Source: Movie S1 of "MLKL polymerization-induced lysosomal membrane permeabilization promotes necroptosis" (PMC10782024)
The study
The authors induce necroptosis, a regulated form of cell death that depends on the kinases RIPK1 and RIPK3 and the protein MLKL, in cultured human cells, and test what part lysosomes and their proteases play in it.

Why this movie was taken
It is part of the first description of lysosomes in human cells under necroptotic treatment. HT-29 human colon cancer cells were preloaded overnight with 10 kDa green Dextran, which is taken up by endocytosis and held in lysosomes, so green reports where this lysosomal cargo is. Cells were then treated with TNF (100 ng/mL, five times the usual amount, to speed up the process), 100 nM Smac-mimetic and 20 µM of the caspase inhibitor Z-VAD-FMK. Single panel, green channel only, no untreated control shown. Live imaging on a Nikon Ti microscope at 10 min intervals; 27 frames. No clock or scale bar is visible in the first and last frames, and the exact delay between treatment and first frame is not stated.

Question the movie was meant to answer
What happens to the distribution and brightness of the lysosomal dextran in each cell after necroptosis is induced, and when?

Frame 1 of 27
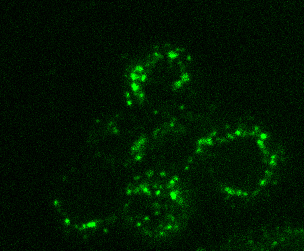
HT-29 colon cancer cells took up 10 kDa dextran by endocytosis overnight and delivered it to their lysosomes. Human enzymes barely digest dextran, and a sugar polymer this size cannot cross an intact membrane, so it stays with the acid hydrolases, including cathepsins, that the lysosome keeps from the cytosol. The treatment pushes TNF signalling toward death: Smac-mimetic depletes the cIAPs that favour survival, and Z-VAD-FMK blocks the caspase-8 that would otherwise trigger apoptosis and cleave RIPK1 and RIPK3. From other work, RIPK3 then phosphorylates MLKL, which oligomerises and damages membranes. The movie asks whether the lysosomal membrane holds during this sequence: leakage should turn dots into a diffuse haze through the cell, whereas exocytosis or plasma membrane rupture should lose dextran from the cell.

At this point the lysosomes still hold their cargo. Dextran sits in discrete puncta, some clustered, arranged in arcs around dark centres that are probably nuclei, which 10 kDa dextran free in the cytosol could enter through nuclear pores. Several cells show this pattern, with differing loads. The faint haze around some puncta is probably out-of-focus lysosomes, although slight early leakage cannot be excluded, since treatment had already begun and no untreated cells are shown.

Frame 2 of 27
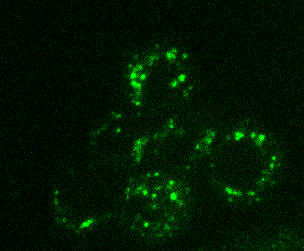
The lysosomes are still retaining dextran ten minutes on, and they are moving about inside living cells. In the large ringed cell, the chain along one side of the dark centre has broken into separate clumps with gaps between them, and the cell's rim looks rounder. The clump at the end of that chain is now set apart, beside the neighbouring central cell, so it may belong to that neighbour and the two cells may be pulling slightly apart. Other cells keep the same overall layout with individual puncta shifted. This is probably ordinary traffic, with dynein and kinesin carrying lysosomes along microtubules. Ten minutes is too long to follow single organelles, and a small focus change could also make puncta appear or vanish.

Leakage would have filled the cytosol and the probable nuclei with haze, yet the dark centres remain dark and the puncta stay bright. If RIPK1–RIPK3–MLKL signalling is already under way, it has not yet visibly released this 10 kDa cargo. Smaller leaks, such as protons, would not be reliably shown by this probe.

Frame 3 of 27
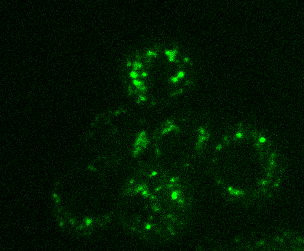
The lysosomes still keep their dextran, and the cells differ in how much these organelles move. In the uppermost cell, the bright pair beside the dark centre has barely shifted in ten minutes, so these lysosomes are probably tethered or crowded near the nucleus. In the middle of the group, the looser strings have become more compact patches bordering a dark centre, which fits transport along microtubules, though a cell shifting or rounding slightly would look similar.

The large ringed cell deserves watching: several of its clumps are smaller or dimmer than before, and the side chain has become fainter. If lysosomes were leaking there, the lost dextran should appear as haze in the cytosol and probable nucleus, yet its centre stays dark. Movement out of the focal plane is therefore the simpler explanation, with exocytosis of some cargo possible but untested. One interval of dimming is no larger than the ordinary variation so far, so release has not been shown.

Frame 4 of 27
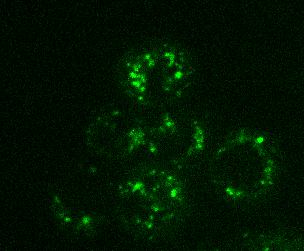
The lysosomes are still intact to 10 kDa dextran, and their traffic continues. In the large ringed cell, the side chain that had faded is brighter and more compact again, while one bright punctum at the cell's upper edge has given way to a dimmer patch. Cargo lost by leakage or exocytosis would not return like this, so the earlier dimming was probably lysosomes moving in and out of focus.

In the uppermost cell, the bright pair beside the dark centre is now one large bright spot, with fainter puncta nearby. The two lysosomes may have fused or docked too closely to resolve, or one may have moved away. This weakens my earlier suggestion that they were tethered.

The dark centres show no clear filling with dextran, and each cell keeps a punctate pattern. Any necroptotic signalling under way has therefore not yet produced visible release of this cargo.

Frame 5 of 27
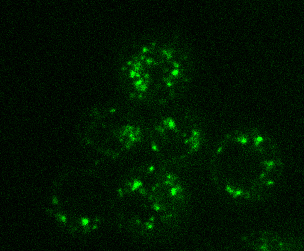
The lysosomes continue to hold their dextran, and the reversals now visible argue against cargo loss. In the large ringed cell, the dim patch at the upper edge has become a compact bright clump again, while the side chain has split into separate clumps. Brightness that returns within ten minutes fits lysosomes gathering, dispersing and crossing the focal plane, because dextran spilled into the cytosol would not be repackaged that fast.

In the uppermost cell, the lysosomes form a somewhat tighter ring: the large bright punctum and its neighbours lie slightly closer to the dark centre, and fewer faint outlying puncta are visible. Dynein-driven transport toward the nucleus could do this, as could the cell beginning to round or shrink, but one small shift does not establish a trend.

The probable nuclei remain dark in both cells, so necroptotic signalling has still not produced visible release of this cargo.

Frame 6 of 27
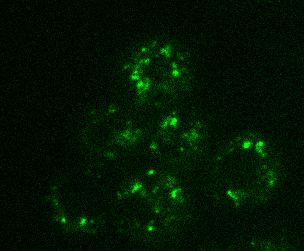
Most lysosomes still hold their dextran, but two clusters among the central cells have become fainter and less sharply dotted, while clumps in the large ringed cell have become more compact and at least as bright. Bleaching or a uniform focus shift should not affect neighbours so differently, so local lysosome movement, including in depth, is the likeliest cause.

The softened clusters could suggest leakage, but free 10 kDa dextran would spread through a cell within seconds and enter the nucleus. This haze stays confined to the original patches, which fits lysosomes slightly out of focus better. Partial release, diluted below detection, remains possible, so it matters whether these patches recover.

In the uppermost cell, the bright lysosome beside the dark centre has hardly moved and faint puncta are again visible farther out, so the tightening I noted has not continued. The probable nuclei stay dark, with no clear sign yet of lysosomal or plasma membrane rupture.

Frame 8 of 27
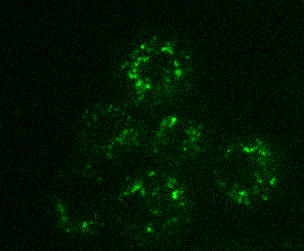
Most cells still hold their dextran in lysosomes after another twenty minutes, but the lower central cell is slowly losing signal. Its puncta have thinned out since the start and its summed signal is down by nearly half, although its brightest lysosomes remain sharp. The uppermost cell has lost far less over the same time, so bleaching alone cannot explain this; exocytosis, slow leakage diluted below detection or lysosomes moving out of focus could.

In the large ringed cell the lysosomes have spread out rather than emptied. First the lower clump broke into several puncta along the edge of the dark centre, then the two bright upper clumps loosened into a thinner chain, while dextran reappeared along the side between them. Peak brightness fell as more of the rim filled, which fits clustered lysosomes separating along microtubules.

Of the two softened central clusters, one has resolved into a strand of small puncta bordering a dark centre and the other is dotted again, though both remain dim. Leaked dextran could not regain that texture, so rearrangement or defocus explains them better. In the uppermost cell, the ring is slightly wider, further weakening the idea of tightening. The probable nuclei stay dark, so lysosomal rupture is still not evident.

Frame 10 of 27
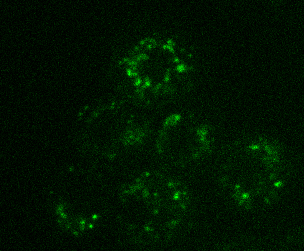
The cells are diverging: most keep much of their dextran in visible lysosomes, while the lower central cell's summed signal is now down by more than half, with fewer and dimmer puncta but no haze. The large ringed cell and the uppermost cell have also lost roughly a quarter, while the lower-left cell's puncta became sharper and brighter, so neither bleaching nor a uniform focus change explains everything. Cargo loss or lysosomes shifting in depth within each cell could both contribute.

In the central cells, the strand of small puncta bordering a dark centre has blurred into a soft patch and stayed so for two frames, so its recovered texture did not last. The large ringed cell's upper side has become hazier, although compact bright clumps remain on its rim. Because this haze stays local and the probable nuclei remain dark, lysosomes out of focus still fit better than free cytosolic dextran, though partial leakage is possible.

In the central cell beside that patch, the two flanking clusters have moved apart across the dark centre over both intervals. This could be early swelling, as expected when MLKL damages the plasma membrane, but flattening or outward lysosome transport would look similar without a cell outline. The uppermost cell keeps its punctate ring, so no shared rupture has begun.

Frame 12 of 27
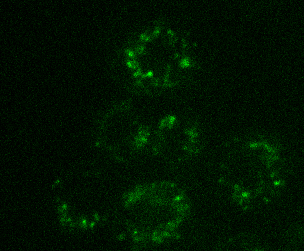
The lower central cell now gives the first plausible sign of lysosomal leakage. Its scattered puncta gave way within ten minutes to haze along its upper side, and ten minutes later the haze brightened around most of the rim, with faint signal in the formerly darker interior and a few puncta surviving. The cell's summed signal rose by about half in these twenty minutes even as its brightest puncta dimmed, reversing its earlier decline. It cannot have taken up that much new dextran so fast, so either the dye brightened on leaving crowded, acidic lysosomes, if it is quenched or pH-sensitive, or the cell moved and brought more lysosomes into focus. Neighbouring cells keep sharp puncta and did not brighten this way, so a uniform focus change cannot explain this.

The interior is still much darker than the rim, though, and freely diffusing 10 kDa dextran should enter the nucleus, so crowded lysosomes above or below focus remain possible. Persistent haze would favour leakage. That the cell still holds this dextran argues against a wide-open plasma membrane.

The uppermost cell shifted as a unit while keeping its punctate ring and dark centre. In the central cell, the flanking clusters moved closer again, weakening my swelling suggestion, and the neighbouring soft patch became more compact and brighter, favouring rearrangement over leakage there.

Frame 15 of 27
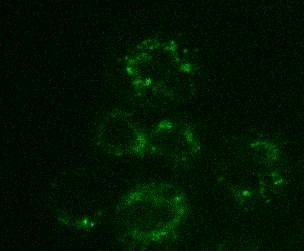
The lower central cell's haze has lasted another thirty minutes and smoothed into an almost continuous band around a dark oval, with one clear punctum left on its upper rim. That persistence strengthens the case for lysosomal leakage, since earlier soft patches regained their dots. The oval is not empty: it holds roughly a third of the rim's signal above the surroundings, more than the dark centres of cells with sharp puncta usually do. This could be some dextran entering the nucleus or blur from the rim above and below it. Free 10 kDa dextran enters nuclei rapidly in permeabilised cells (PMC12867411), so simple free diffusion should have evened out the contrast. Partial release, dextran held up in the cytoplasm, or many small or out-of-focus lysosomes could all give this pattern.

The left central cell now shows a faint, fairly continuous rim that emerged over the first two intervals, and its neighbour's side cluster has stretched along the rim. Similar leakage may be starting there, but redistribution fits too. The lower-left cell has steadily lost its outlying puncta without gaining haze, suggesting focus change or cargo loss. The uppermost and rightmost cells keep distinct puncta, though somewhat softer and dimmer, so any permeabilisation is staggered between cells.

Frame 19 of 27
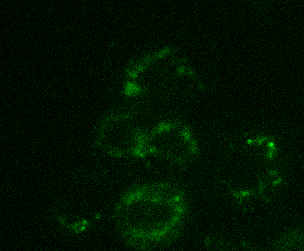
The uppermost cell has now changed its lysosome layout abruptly. Its lysosomes stayed punctate for the first ten minutes. Within the next ten, several puncta on one side gave way to a single broad, rounded patch, while the rest thinned into a smoother arc around a wider dark centre; over the last twenty the arc blurred and dimmed, though the patch kept its brightness. Such a patch could be lysosomes clustered or fused, which activated MLKL is reported to promote before the membrane leaks (PMC11893596). Swelling could also crowd them to one side: in the authors' companion recording of HT-29 cells under the same treatment, one cell balloons on one side with its lysosomes packed into the other. Defocus as the cell changes shape would look similar.

The dimming itself was not sudden. The cell had already lost about half its early signal before this rearrangement and lost roughly a fifth more over these last thirty minutes, so redistribution is abrupt but cargo loss, dilution or movement out of focus is gradual. The still-dark centre shows no free spread of dextran.

The lower central cell's hazy band persists with little change, so its disruption was lasting but has not visibly emptied the cell. The rightmost cell's puncta have sharpened and brightened while its summed signal stayed level, so dispersed lysosomes probably regathered or returned to focus, and they still hold.

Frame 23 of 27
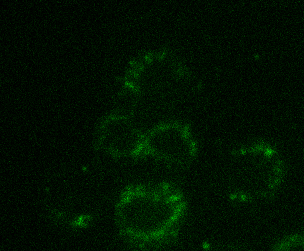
The rightmost cell, whose lysosomes I said were still holding, now seems to be changing too, but gradually. Its side puncta blurred step by step over forty minutes into a soft arc, and the bright upper lysosomes dimmed and softened, though a few puncta remain at the upper and lower edges. Its summed signal hardly changed meanwhile, so the dextran spread out rather than left the cell. Lysosomal permeabilisation could do this, as could lysosomes dispersing or the cell rounding and blurring them. The central cell's upper cluster also smoothed into a thin arc, and a cell coming into view at the edge of the field shows a smooth hazy band around a dark centre, with no distinct puncta.

The uppermost cell keeps fading: its soft patch shrank and dimmed. Small faint clumps reappeared along its arc, so some of its lysosomes may still hold dextran. The lower central cell's band turned patchier, around a rounder dark centre, which may reflect swelling or reshaping. Its summed signal has crept up rather than fallen, so it has not emptied, and its centre remains much darker than the rim. Isolated spots outside the cells could be shed debris or vesicles, but their origin is not visible.

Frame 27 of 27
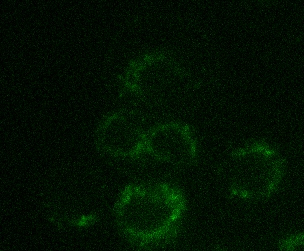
Most of these cells now hold their dextran in soft perinuclear bands rather than distinct lysosomes, and the last forty minutes brought slow blurring with no new abrupt event. In the rightmost cell, the brightest upper lysosomes held for about twenty minutes and then dimmed into the arc, while the lower pair faded but stayed visible; its summed signal stayed level, so the cargo was redistributed, not lost. The uppermost cell's small clumps also softened and dimmed, so the recovery I noted did not last. Its neighbours keep thin, smooth rims.

Continued lysosomal permeabilisation, staggered between cells, would explain this loss of texture. The lower central cell's signal is also unchanged over these forty minutes, so bleaching has probably contributed little lately, although focus drift and blur cannot be excluded. The lower-left cell keeps a compact patch, and only the uppermost cell ends with most of its signal gone, so cargo loss is neither uniform nor complete. The rightmost cell's centre is slightly brighter relative to its rim than before, but no probable nucleus has filled to the level of the surrounding band, leaving free cytosolic dextran unproven. The movie therefore supports lysosomal disruption during necroptotic treatment, but cannot time it against MLKL activation or plasma membrane rupture.

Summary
HT-29 lysosomes hold endocytosed dextran beside their digestive enzymes, so dextran shows whether that compartment stays closed. In necroptosis, known from other work, RIPK1 and RIPK3 activate MLKL, which damages membranes, reportedly including those of lysosomes (PMC11893596). Times here run from the first frame, an unknown delay after treatment.

For about 90 minutes most lysosomes stayed punctate, clustering and separating around dark, probably nuclear, centres, while the lower central cell slowly lost over half its signal. Between 90 and 110 minutes its remaining puncta gave way to haze and its signal rose again; the haze became a nearly continuous band by 140 minutes and persisted to the end. The uppermost cell, already half dimmed, abruptly rearranged its lysosomes into a broad patch and thin arc at 150–160 minutes, then kept fading. The rightmost cell blurred gradually from about 180 minutes without losing more signal. By 260 minutes soft bands predominated, although some compact patches remained. Staggered lysosomal permeabilisation probably contributed, but MLKL activity and plasma membrane rupture were not visible.

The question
The movie answers this partly. Dextran went from discrete puncta (frames 1–8) to soft perinuclear bands (frame 27), at different times: frames 10–12 in the lower central cell, 16–17 in the uppermost, and 19–23 onward in the rightmost. Brightness did not follow one course. The uppermost cell ended with roughly a third of its starting signal; the lower central cell more than halved by frame 10, then recovered to about four fifths; the rightmost roughly halved by frame 16 and then held level. These differences rule out bleaching as the sole cause. Loss of puncta fits lysosomal leakage, but the centres never filled to the level of the band, so free cytosolic dextran is unproven. Without an untreated control, cell outline or focus reference, defocus and shape change cannot be separated from release. The treatment delay is unknown, so the onset after necroptosis induction cannot be given.

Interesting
First, the dark centres stayed much darker than the surrounding band after puncta were lost, yet not empty: in the lower central cell the centre rose to about a quarter to a third of the rim's signal when the haze formed. Some dextran may have entered the nucleus, or blur from the rim may have covered it. Free 10 kDa dextran enters nuclei rapidly in permeabilised cells (PMC12867411), so release may be partial, or dextran may be retained in the cytoplasm or in small, unresolved lysosomes. I am confident of the contrast, not its cause. A nuclear dye, galectin-3 reporter and confocal stacks, with dextrans of several sizes, would separate these.

Second, the lower central cell kept its band for about 150 minutes after losing puncta. Its plasma membrane may have stayed closed to dextran, or the cargo may still be in organelles. In the authors' companion recording of HT-29 cells, a ballooned cell's LysoTracker signal faded long before Sytox Green entered, which makes a delay between lysosomal change and plasma membrane rupture plausible here. Imaging a membrane-impermeant DNA dye and tagged MLKL alongside dextran would order the events.

Third, that cell's summed signal rose by about half as the haze formed (frames 10–12), while its brightest puncta dimmed and its larger neighbours did not brighten. New uptake could hardly do this in twenty minutes. If the dye is pH-sensitive or self-quenched, which is not stated, lysosomal alkalinisation or release into neutral cytosol would raise its signal; lysosomes moving into focus could too. Co-loading pH-insensitive dextran and measuring both signals through the whole cell volume would test it.

